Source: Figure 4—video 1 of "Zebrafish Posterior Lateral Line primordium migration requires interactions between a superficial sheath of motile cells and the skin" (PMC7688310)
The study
The authors image the posterior lateral line primordium, a group of about 100-150 cells that normally travels towards the tail between the skin and the underlying somites of the zebrafish embryo. They examine its cells and protrusions, and test the role of surrounding tissue by manipulating the skin.

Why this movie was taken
It is part of the skin-removal experiment. Skin over the primordium was removed by hand with a tungsten needle, and the living, anaesthetised embryo was re-embedded in 1% low-melt agarose and filmed. Green is Tg(cldnb:lyn-gfp), a membrane marker in primordium cells and also in the periderm (outer skin layer). Magenta is Tg(krt4:dsred), cytoplasmic DsRed in the periderm and basal skin layers. Single panel; each frame is a Z-projection of a confocal stack. The printed clock runs from 0 to 176 min; scale bar 30 µm. The direction of the tail is not labelled; in other figures of the paper normal migration is to the right.

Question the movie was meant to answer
How do the primordium and the nearby skin behave over time after the overlying skin has been removed?

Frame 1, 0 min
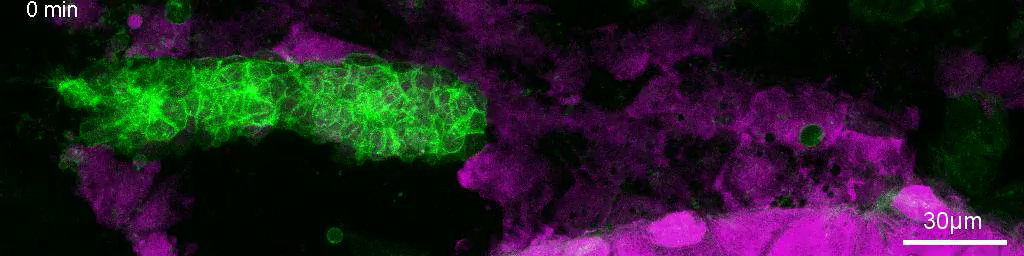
The posterior lateral line primordium is a cohesive cluster of migrating epithelial cells, here about 125 µm long and held together as one tissue, with lyn-GFP outlining tightly packed membranes. From other work, its cells follow a stripe of the chemokine Cxcl12a along the flank. Leading cells sense it through Cxcr4b, while trailing cells remove it with Cxcr7b, so the group makes its own gradient. FGF signalling meanwhile organises the rear cells into rosettes that will be deposited as sensory organs. The bright membrane foci toward the presumed rear probably mark apical constrictions of such rosettes, and the blunt, rounded end facing the broad DsRed-positive skin is probably the leading edge.

The primordium normally travels in a narrow space between skin and somites, so its cells could grip or be confined by either surface. Removing the skin asks whether that overlying layer is needed for movement, and how the wounded epithelium responds.

At the start, the primordium lies largely uncovered, and a skin-free gap borders one flank. A dim DsRed veil coincides with its front half, about twice as strong as over the rear but far below intact skin, so a thin remnant of skin may remain there. Ragged skin lies behind, alongside and ahead, patchy near the wound but brighter and more continuous farther away. The primordium itself looks intact, so surgery has not obviously broken it up. One frame cannot show whether it is moving.

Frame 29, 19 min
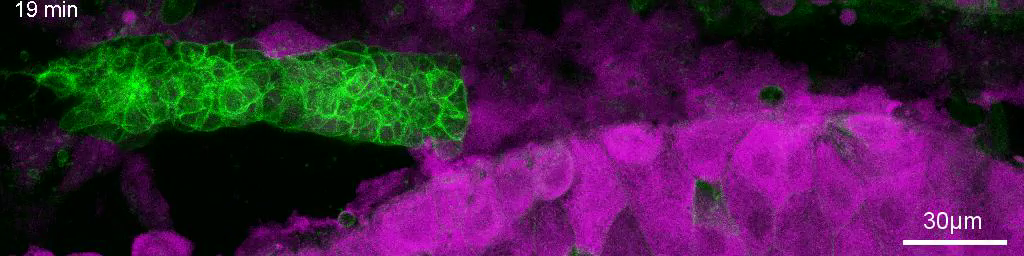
The skin is closing the wound while the primordium stalls. The bright DsRed-positive epithelium advances as a continuous sheet toward the primordium and across the patchy area ahead of it. A recognisable cell at its margin moves roughly 25 µm in 19 min and keeps its neighbours. Part of this is shared drift, but the sheet moves much farther than the primordium or the skin beside it, so it is really spreading. In zebrafish larval wounds, basal cells migrate actively while the superficial layer contracts a purse string (PMC7721437); either could act here, but DsRed shows neither. Near the primordium's rear, loose skin thins into strands and is not yet closing the gap.

The primordium keeps its length and rosette-like foci. Tip and foci shift about 5 µm rearward together, so this is probably drift rather than reversed migration. Its edge facing the gap bears rounded, dimly outlined bulges of about 5–7 µm that change from minute to minute and largely smooth out by 19 min. They are probably blebs, which uncovered superficial cells form in another movie of this study, although rounded edge cells could look similar here. A cell failing to grip would bleb instead of spreading, which fits lost traction; surgical damage could also slow the tissue. The front becomes blunter, and from about 15–18 min a DsRed-positive flap touches its corner, where the primordium bulges slightly toward it.

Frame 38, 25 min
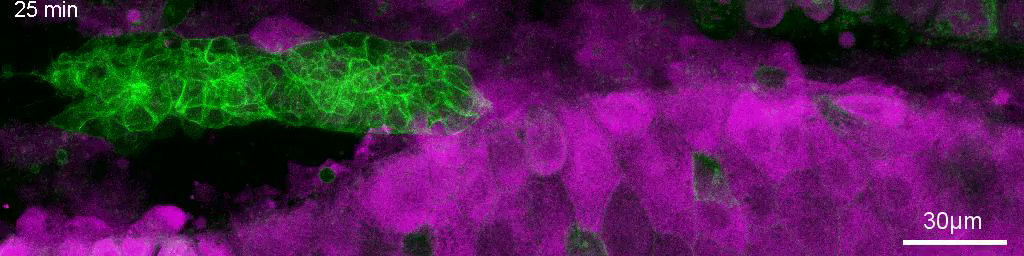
The advancing skin reaches the primordium's front flank, and the front begins to change shape. At the wound margin, the skin pushes out a broad, thin sheet with dim DsRed, whose edge folds into bright ruffles and reshapes within a minute or two. By about 23 min it meets the primordium on a broad front, beyond the earlier touch at the corner, and the brighter cells behind fill in. This favours crawling by lamellipodia here, though without an actin marker a contractile cable elsewhere along the edge remains possible. A vesicle-like body carried at the margin travels about 14 µm in 6 min, so closure is quick.

Once DsRed-positive skin touches it, the primordium's squared-off front draws into a blunt point about 5–7 µm farther forward, while the adjacent skin cell shifts slightly rearward. The front is therefore probably extending rather than drifting, perhaps because it has regained a surface to grip. DsRed and lyn-GFP overlap at its tip and flank, but a projection cannot show whether skin lies above it. The rear advances less, so sustained migration is not established.

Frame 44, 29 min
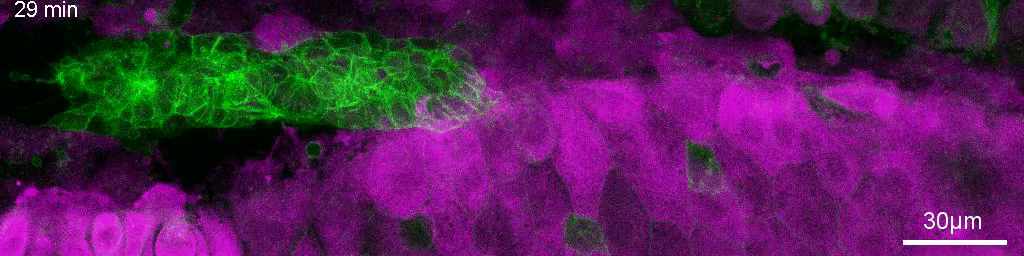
The skin is now closing the wound from two sides and beginning to overlap the primordium's front. The DsRed-positive sheet, at first in contact only with the tip and flank, comes to share about 20 µm of the leading region with lyn-GFP. Primordium cell outlines remain visible there, so the skin is probably sliding over the cells rather than displacing them, although a projection cannot prove which lies on top.

Near the rear, the opposite wound margin has also become active. Its rounded cells flatten within about a minute, then their edge spreads some 5 µm toward the primordium over the interval. Rapid flattening before advance suggests cells regaining adhesion and crawling, while the main sheet carries its vesicle-like body about 8 µm further into the gap.

The primordium's tip tapers and extends only another 2–3 µm, within the skin-contacted region. The middle rosette stays put and the rear focus moves by about 2 µm, so this is still mainly a frontal change of shape. Renewed traction on skin is plausible, but the timing alone is only a correlation.

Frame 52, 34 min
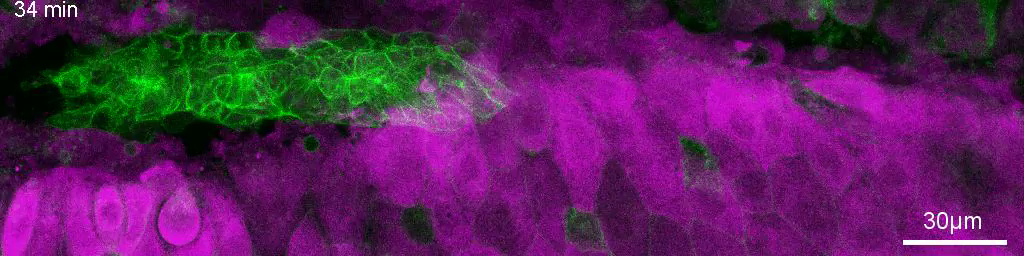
The skin is now zippering the wound shut along the primordium's flank, extending its overlap from the leading region rearward. The shared DsRed and lyn-GFP zone grows from about 20 to 45 µm, with primordium outlines still visible through it, consistent with skin sliding across the cells.

Beneath the middle and rear, the remaining gap roughly halves in width, from about 16 to 8–10 µm, as dim skin spreads in from both sides. Small, irregular DsRed protrusions reach into the gap and are soon followed by a more continuous sheet, again suggesting crawling. A brighter cell at the rear margin bulges about 4–5 µm by 31 min, then nearly stops while the dim layer continues. That layer is probably a thin lamella or a separate skin layer. The vesicle-like body hardly advances as skin fills in around it, so it no longer tracks the edge.

The primordium's tip gains 3–4 µm and the focus of its middle rosette about as much, while the rear margin stays put. The middle rosette is still almost free of DsRed, so it is probably being pulled by covered cells ahead or gripping from below. This is a first hint that the body is starting to follow, though too small and brief to call collective migration.

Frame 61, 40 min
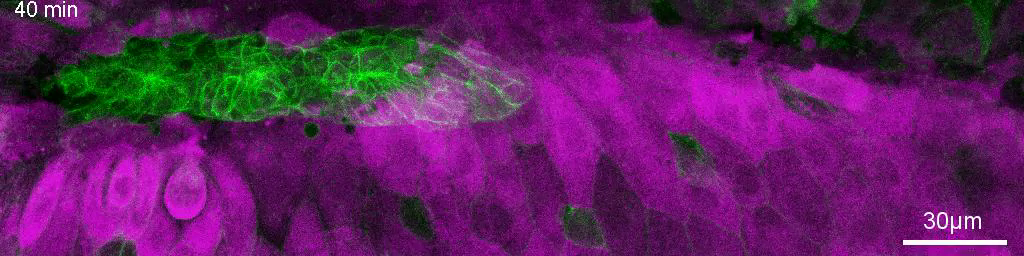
The skin nearly seals the gap beneath the primordium, and the primordium's front extends further. From the rear margin, the thin, dim DsRed layer reaches the primordium by about 37 min. The brighter cells follow: a teardrop-shaped cell moves about 5 µm toward the wound, and a short process above its narrow neck meets the primordium by 40 min. The brighter cell's earlier pause was therefore temporary. A thin front followed by stretched cell bodies suggests crawling that pulls the rest along, although pushing from neighbours could contribute.

DsRed now overlaps roughly 55 µm of the primordium and spans most of the leading region's width. There, its cells look elongated along the migration axis. The tip gains about 4 µm at a fairly steady pace, and the middle and hindmost rosettes advance about 3 µm each. The body is therefore following almost as fast as the front, although the shift is little more than that of nearby skin. Front cells are probably regaining traction and starting to draw the rear along through cell contacts.

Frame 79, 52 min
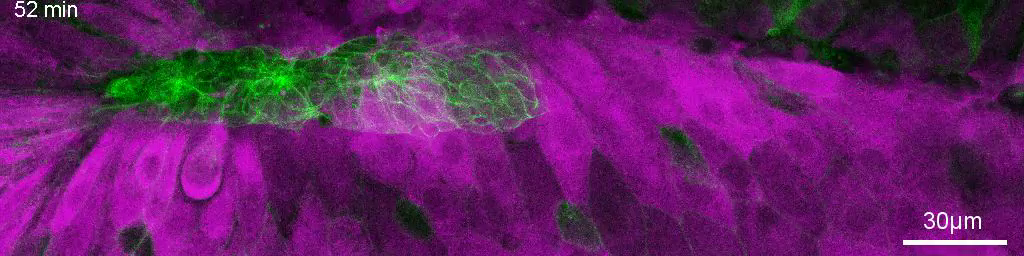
The whole primordium now begins to move as a group, and its rear closes up behind it. The hindmost, middle and front rosette foci all advance about 6–8 µm in 12 min, roughly 0.5–0.6 µm/min, while the tip gains 4–5 µm. The rear margin gains about 13 µm, so the length falls from roughly 134 to 126 µm, near its starting value. The front's stretch has relaxed: leading cells look rounder and the tip broadens. Because foci far apart move together, the cells remain mechanically coupled.

The skin could contribute at the rear. Behind the primordium, DsRed-positive cells advance about 10 µm and stretch into rays converging on its rear, while the teardrop-shaped cell moves only about 4 µm. Their alignment suggests tension toward the last opening, from crawling or perhaps a contractile margin, which could squeeze the rear forward. It cannot explain the front: skin ahead slips some 2–3 µm rearward as the front rosette moves forward. Strong DsRed spreads over that front rosette during this interval, whereas the middle and hindmost rosettes are still nearly uncovered yet keep pace. Covered front cells may therefore be pulling uncovered ones, although grip from below is also possible.

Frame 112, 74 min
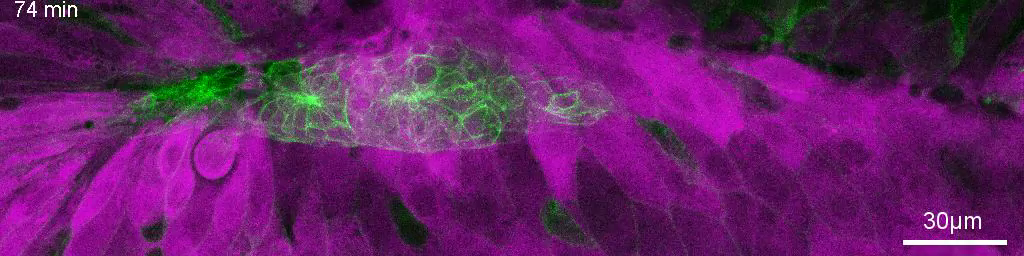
The primordium keeps travelling as a group as the skin covers more of it. Its tip advances about 20 µm in 22 min, slowly at first and steadily after about 56 min, as a few leading cells push out a narrow extension within DsRed-positive territory. All three rosette foci follow by 7–10 µm, near 0.4 µm/min, while skin ahead slips 3–4 µm rearward and the teardrop-shaped cell shifts only about 3 µm. Drift or dragging by surrounding skin is therefore a poor explanation, strengthening the case for renewed traction, although the tip still outruns the body.

DsRed overlap spreads over the middle rosette, mostly after about 60 min, leaving mainly the hindmost rosette and a small flank patch strongly lyn-GFP-bright; converging skin cells continue narrowing that opening. Beneath this overlap, cells arrange more clearly around bright central foci, with straighter boundaries between groups. The rosettes evidently persist and may be recovering their epithelial order, though flattening under the returning skin could also make them easier to see. At the wound margin, the teardrop-shaped skin cell loses its neck and rounds up, perhaps as its contact with the edge is lost.

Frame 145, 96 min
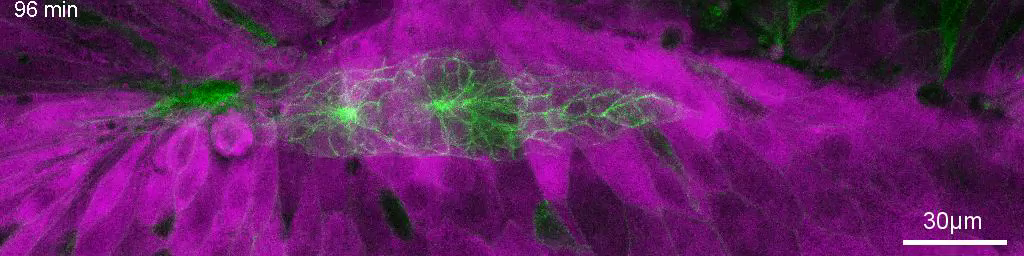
The primordium now travels as a cohesive group beneath the repaired skin but leaves its hindmost rosette behind. The two rosettes ahead each advance about 10 µm, or 0.4–0.5 µm/min, while nearby skin cells stay put or shift slightly rearward. The skin is therefore not carrying them. This is still about half the roughly 60 µm/h of wild-type primordia (PMC13286361). The tip gains close to 20 µm as its narrow extension fills with elongated leading cells. Regained traction is the likely cause, though recovery from surgery remains possible.

A lyn-GFP-bright, DsRed-poor patch keeps its sharp front edge fixed to the skin as primordium cells move past, so it is probably a gap or poorly labelled skin cell.

The hindmost rosette, which had kept pace until now, gains only about 2 µm. Its distance to the next rosette grows from about 32 to 40 µm, and its star-like focus flattens into a streak as lyn-GFP weakens. Trailing cells normally lose migratory capacity and are deposited (PMC12190344), so this could be ordinary deposition. Yet it is also the one rosette with almost no DsRed over it, at the point where skin cells converge, so lack of cover or damage may have pinned it. Beside it, the rounded skin cell becomes irregular from about 80 min. The small flank patch disappears, consistent with further closure.

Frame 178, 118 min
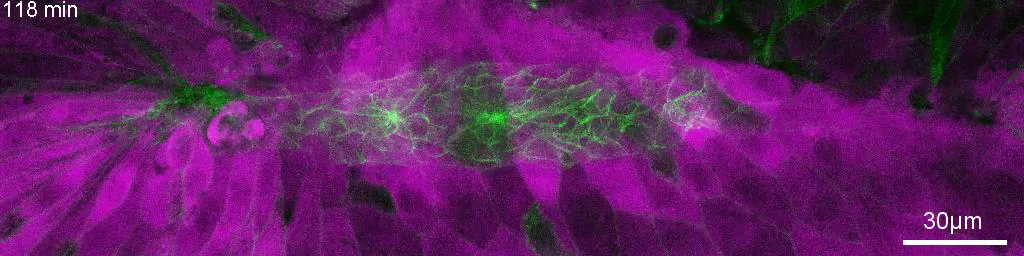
The primordium now migrates steadily and faster as one tissue beneath the repaired skin. Its two travelling rosettes advance about 12 and 15 µm in 22 min, roughly 0.6–0.7 µm/min, up from 0.4–0.5, while neighbouring skin cells slip up to 3–4 µm rearward. The primordium is therefore moving against its cover, as expected if its cells have regained traction; recovery from surgery could also explain the acceleration.

The front changes mode. Its pointed extension pulls back about 5 µm between roughly 104 and 110 min as leading cells round up and fill in behind it. From about 113 min a faint lyn-GFP veil spreads ahead, probably a thin protrusion although it overlaps a DsRed-poor skin cell. The brightly outlined front therefore gains only about 11 µm overall, thickening while the rosettes catch up.

The earlier DsRed-poor patch still moves with the skin as the front rosette slides into it. Its straight-sided, cell-like outline favours a poorly labelled skin cell over a hole.

The rosette left behind hardly moves, now some 50 µm behind the next one, and its focus keeps dimming among converging skin cells. Beside it, the formerly teardrop-shaped skin cell breaks into lobes after about 107 min, probably dying after wounding.

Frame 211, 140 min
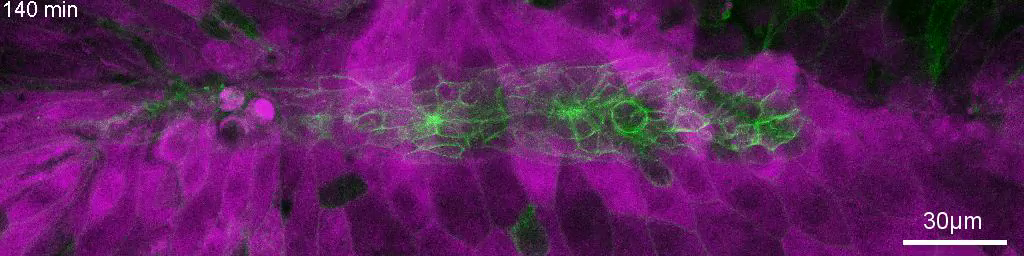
The primordium keeps migrating, and its leading cells fill out the faint veil ahead of them into a broad, blunt front. The front rosette advances about 21 µm, close to 1 µm/min, and the brightly outlined front gains some 25 µm, while the veil's faint outer edge moves by perhaps half that. Protrusions thus seem to spread first and cell bodies to follow. Leading-cell membranes meet at a bright vertex from about 133 min. This could be new epithelial order or simply crowding, and thinner DsRed there may make the membranes easier to see.

The rear rosette of the travelling group lags until about 126 min, at under 0.4 µm/min, then speeds up to gain about 12 µm in all. The gap between the two rosettes widens from about 31 to 41 µm, suggesting that traction ahead pulls the rear along, though rear adhesion may also be loosening. Skin cells stay put or slip rearward, and the DsRed-poor patch remains with them as the rear rosette enters it.

Ahead of the front rosette, one cell rounds to about 10 µm, probably entering mitosis; no division is visible yet. Skin finally closes over the rosette left behind: DsRed there rises about fourfold as its lyn-GFP fades. The lobed skin cell beside it separates into round bodies, supporting cell death.

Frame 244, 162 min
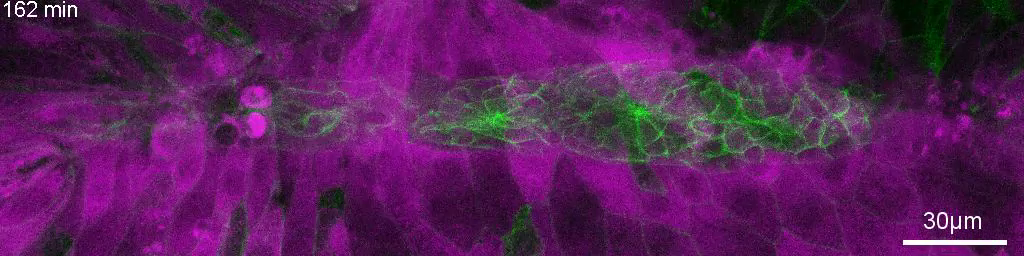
The primordium now migrates as a coordinated group. Its front rosette advances about 20 µm, its tip 19–20 µm and its rear rosette 18 µm, at roughly 0.8–0.9 µm/min, while neighbouring skin stays put or slips slightly rearward. This approaches the roughly 60 µm/h of wild-type primordia (PMC13286361). The rear has thus largely caught up with the front's pace, as expected if most of the group now has traction.

At the tip, thin lyn-GFP membranes spread forward around 144–147 min before cell bodies fill in, consistent with protrusive crawling. The bright frontal vertex then breaks up as leading cells rearrange, so it was probably crowding rather than a new rosette.

Behind the rear rosette, a second small lyn-GFP-positive group stays almost stationary, some 30 µm ahead of the rosette already left behind. Its link to the body thins to a chain of faintly outlined cells across an approximately 18 µm stretch by 162 min. Deposited neuromasts normally stay linked by such interneuromast cells (PMC13286361), so this looks like deposition, though loss after surgery remains possible.

The rounded cell loses its round outline by 144 min, consistent with division, but daughters cannot be distinguished.

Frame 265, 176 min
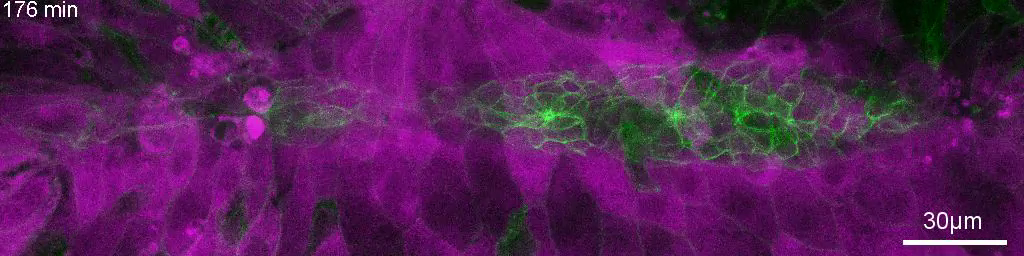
The primordium keeps migrating beneath the repaired skin, and its rear now moves slightly faster than its middle. In 14 min the rear rosette advances about 15 µm, the front rosette 11 µm and the tip 13–14 µm, so most of the group moves at roughly 0.8–1 µm/min. The inter-rosette gap shortens from about 41 to 37 µm, consistent with trailing cells releasing adhesion and being pulled in. Surrounding skin still barely moves.

From about 167 min the blunt front tapers again as leading cells extend thin lyn-GFP membranes tailward, probably renewed protrusion. Rear-rosette cells become more clearly radial around their focus, suggesting well-ordered apical constriction, though the projection may exaggerate this. Farther forward, bright membranes ring a dark centre by 176 min; its identity is uncertain.

The lyn-GFP group left behind stays put while the stretch behind the body lengthens, still spanned by faint cells rather than cleanly broken. Overall, migration recovers as skin returns, supporting a need for overlying skin, although without a control this sequence cannot exclude simple surgical recovery.

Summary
The primordium is a cohesive migrating epithelium whose leading cells read a chemokine cue while rear cells form rosettes (known from other work). It normally moves between skin and somites. Here it stalled while uncovered: for about 20 min it kept its length and rosette-like foci but made no progress, and its exposed edge bore changing, probably bleb-like bulges. Meanwhile DsRed-positive skin spread as a sheet, touched the front corner by about 15–18 min and the front broadly by 23, overlapped about 20 µm of it by 29 min, and nearly closed the flank gap by 40 min. The tip extended first, from about 22 min. The body began to follow after about 30 min, and between 40 and 52 min all three rosettes advanced together at 0.5–0.6 µm/min. Two rosettes then continued at about 0.4–0.5 µm/min to 96 min, 0.6–0.7 by 118 and 0.8–1 by 162–176, close to the roughly 60 µm/h of wild-type primordia (PMC13286361), while neighbouring skin stayed nearly still or slipped rearward. Regained traction on skin is the likely cause. The hindmost rosette stopped after about 75 min and was left behind, followed later by a smaller trailing group.

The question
After skin removal, the primordium stays intact but stops; the skin closes over most of it within about 75 min, and over the last rosette by about 140. Collective migration resumes during this closure and speeds up beneath it. The movie shows this sequence clearly: uncovered and stalled (0–19 min), front contacted and stretching (29), front covered and the whole group moving (52), travelling under cover (118, 176). It answers only partly whether skin is required. Recovery follows skin return and starts at the contacted front, but surgical damage could heal over the same period, and the projection cannot prove which layer lies on top. In companion movies, uncovered superficial cells bleb, and lamellipodia-like protrusions reappear where skin has healed, which fits a traction explanation. One embryo is shown, without a sham-operated control or one in which skin is kept from returning.

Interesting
1. Recovery and cover both run front to rear: the tip extends first, and strong DsRed reaches the front rosette at 40–52 min, the middle one at about 60–74 and the hindmost only at 118–140. Yet the middle and hindmost rosettes started moving while almost uncovered, so covered front cells may pull the rest, or basal grip may contribute. Moderately sure. Test: remove skin over only the front or rear, and image superficial and basal protrusions with mosaic membrane and actin markers.

2. Skin cells form rays converging on the hindmost rosette (52 min). A teardrop-shaped skin cell beside it rounds up by 74 min, becomes irregular from about 80 and breaks into round bodies by 140. This suggests tension toward a final closing point, with some cell death. Convergence and fragmentation are clear; tension and death are inferred. Test: laser-cut the rays, image myosin, and use a caspase reporter or Annexin V.

3. The hindmost rosette keeps pace until about 74 min, then stops, loses its radial focus and fades; a second group is left behind by 162, joined to the body by faint cells. This could be normal deposition with interneuromast cells, or cells pinned because they lay uncovered at the closing wound. That they are primordium cells left behind is clear; the cause is not. Test: photoconvert rear cells, follow whether they form a neuromast, and compare with sham-operated embryos.

